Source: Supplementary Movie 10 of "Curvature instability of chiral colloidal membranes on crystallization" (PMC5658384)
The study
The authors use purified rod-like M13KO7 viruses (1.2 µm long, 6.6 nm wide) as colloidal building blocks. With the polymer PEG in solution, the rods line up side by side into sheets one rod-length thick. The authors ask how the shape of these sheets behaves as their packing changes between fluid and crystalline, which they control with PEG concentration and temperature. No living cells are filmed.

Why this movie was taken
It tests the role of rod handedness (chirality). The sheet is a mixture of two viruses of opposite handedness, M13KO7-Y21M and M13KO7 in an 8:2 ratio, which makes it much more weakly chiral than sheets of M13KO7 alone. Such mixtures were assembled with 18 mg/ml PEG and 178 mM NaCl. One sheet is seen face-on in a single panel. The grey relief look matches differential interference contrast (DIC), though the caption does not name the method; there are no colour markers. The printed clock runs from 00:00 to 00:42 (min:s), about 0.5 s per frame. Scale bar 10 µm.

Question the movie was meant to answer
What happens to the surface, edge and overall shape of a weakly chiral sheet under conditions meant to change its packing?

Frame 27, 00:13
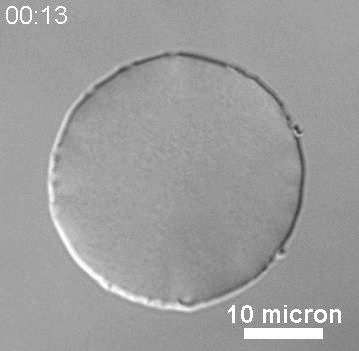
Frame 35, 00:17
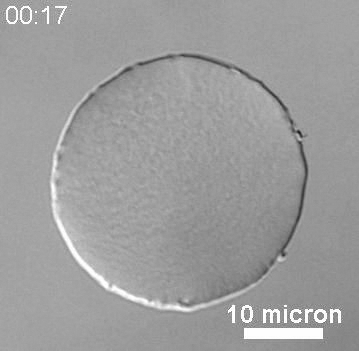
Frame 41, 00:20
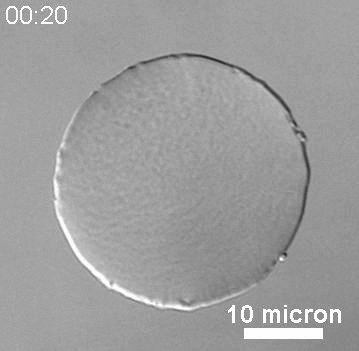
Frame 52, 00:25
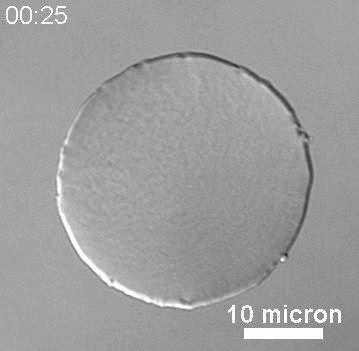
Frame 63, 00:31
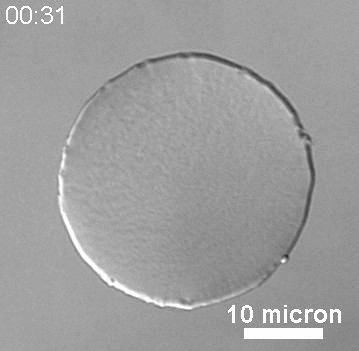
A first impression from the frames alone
Comb-like striations run inward from the rim, suggesting radial wrinkling of the crystal edge. Seen: alternating bands extend a few micrometres inward from rim notches by 00:13, and fine comb-like striations beside the small knot recur at the same place to the end, varying with focus. Around the sheet many run roughly along the radius. Inference: an interior that contracts while the twisted rim keeps its length leaves excess perimeter, which would be stored as short radial ripples. The measured narrowing of about 0.25 µm agrees in sign but is sensitive to focus. This would be buckling at micrometre scale in a sheet that does not fold at large scale.

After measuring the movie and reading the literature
Rim "comb" is mostly sheet-wide crystal grain
In the one weakly chiral sheet filmed, crystallization brings a fine, largely frozen grain about 1.3 µm in scale across the whole face, and the comb at the rim is mostly this grain, with a weak extra radial alignment left over in the outermost 1–3 µm.

What could not be tested comes first: this film has no height data, the sample is not turned under the DIC axis, and there is no second weakly chiral sheet. Everything below about this mixture rests on one sheet.

The sheet is a disc of aligned virus rods that turns from fluid to crystal. The first reader saw comb-like striations running in from the rim and proposed that a contracting interior leaves spare rim length that wrinkles.

The striations are seen. After correcting drift and rotation, the rim zone is smooth in the fluid and textured later, and the pattern stays recognisable for twenty seconds. Its contrast depends on focus, but it starts in several patches at frames 16-26, matching the authors' timing.

They are not confined to the rim. A ring halfway to the centre gains nearly the same contrast (1.34 against 1.53 grey levels) at nearly the same scale (1.26 against 1.35 µm), with no dominant wavelength. Teeth are typically about 1 µm long. Beside the small knot the radius nearly coincides with the stripe direction that DIC shows best, so that example cannot decide. All five chiral sheets opened show fine texture in the solid by eye, and three of three measured exceed their fluid state.

One result goes against a pure 'same grain' reading. In the outermost ring, 1.3-2.8 µm inside the rim, stripes are more radial than isotropic texture through a DIC model (0.32 against 0.20, z about 3.5). A null using the fitted bulk pattern makes the excess larger. The ring is one of five overlapping ones; the others give z -0.4 to 2.1. Three of three chiral sheets lack the excess, without a ripple control there. Broader bands behind notches peak at frames 25-28 and partly persist. Notches predate crystallization but are only partly kept, so imprinting by old rim defects is possible and untested.

The wrinkling account is not supported. No wavelength is selected, and the buckled chiral sheets tested lack the effect. The 0.3 µm narrowing begins before nucleation and varies with focus, and the contour length responds to blur. The paper reports such sheets flat within axial resolution, which would not exclude smaller ripples.

The best reading is a largely frozen, sheet-wide texture that reaches the rim, with DIC helping it look like a comb. Whether it is rod tilt, protrusion, grain disorder or height is unknown. The source paper names tilt and protrusion fluctuations in a chiral solid sheet but, in what was read, does not describe this texture.

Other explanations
1. Radial wrinkling from excess rim length (first reader), about 10% as main cause. For: radial excess 1.3-2.8 µm inside the rim in 1 of 1 weakly chiral sheet; contour about 800 to 807 px while 2piR falls 795 to 790. Against: no dominant wavelength, teeth about 1 µm; no excess in 3 of 3 chiral sheets, all of which buckle; contour reads 810 in the blurred frames 17-22, so it is unreliable; the paper reports flatness within axial resolution, which does not exclude smaller ripples. Height: untested.

2. DIC direction bias alone, about 5% (it contributes). For: knot comb is 3 deg from the favoured direction. Against: no texture in the fluid under the same optics; streaks at the right rim where DIC does not favour them.

3. Old rim defects leaving short streaks as the solid locks in, about 10% as main cause; a natural source for the small excess. For: contour correlates 0.84 between frames 1-8 and 9-16, so notches predate crystallization; bands sit behind notches by eye. Against: late contour correlates only 0.25-0.37 with the early one. Notch-to-streak matching was not measured.

4. Focus artefact, about 5%. For: contrast jumps with refocus. Against: texture begins by frames 20-25, and the fluid lacks it across its own range of blur.

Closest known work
Nearest: PMC5658384 (source, opened). Same: crystallized virus sheets with tilt/protrusion fluctuations, fluid twisted edge, many nucleation centres in the weakly chiral case. Differs: says the weakly chiral sheet is flat; no rim or bulk texture described for it.

PMC11043355 (opened, passages). 2D crystals in vesicle membranes fold and grow petals under contraction and tension. Same: strain of a crystal in a fluid film sets shape. Differs: lipids, closed vesicles, large folds.

PMC4995677 (title and opening only): filamentous virus droplets under thermo-sensitive depletion, not sheets.

Left as new: a measured, largely frozen 1.3 µm texture in one weakly chiral sheet, and its weak radial bias at the outermost rim. A remembered paper on scalloped near-achiral virus membranes could bear on the notches; a title search did not find it, so novelty of the rim features is not established.

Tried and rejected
First circle fit pulled by printed text; refitted with the text side masked. A fixed angular filter gave sector z up to 3.8; replaced by an arc-length filter. The arc-pattern null gives larger rim z (4.6 and 7.9) but depends on that fit, so the isotropic null is used as the main one. Leakage from the late, rougher rim does not explain the excess (z 3.7). One control printed nothing and was repeated. The fitted arc centre was not taken as a nucleation site, since onset is in several patches. A contrast of texture strength with chirality was dropped: sd 2.02 here against 1.23, 2.21 and 3.04 in Movies 2, 4 and 7 shows no clear order.

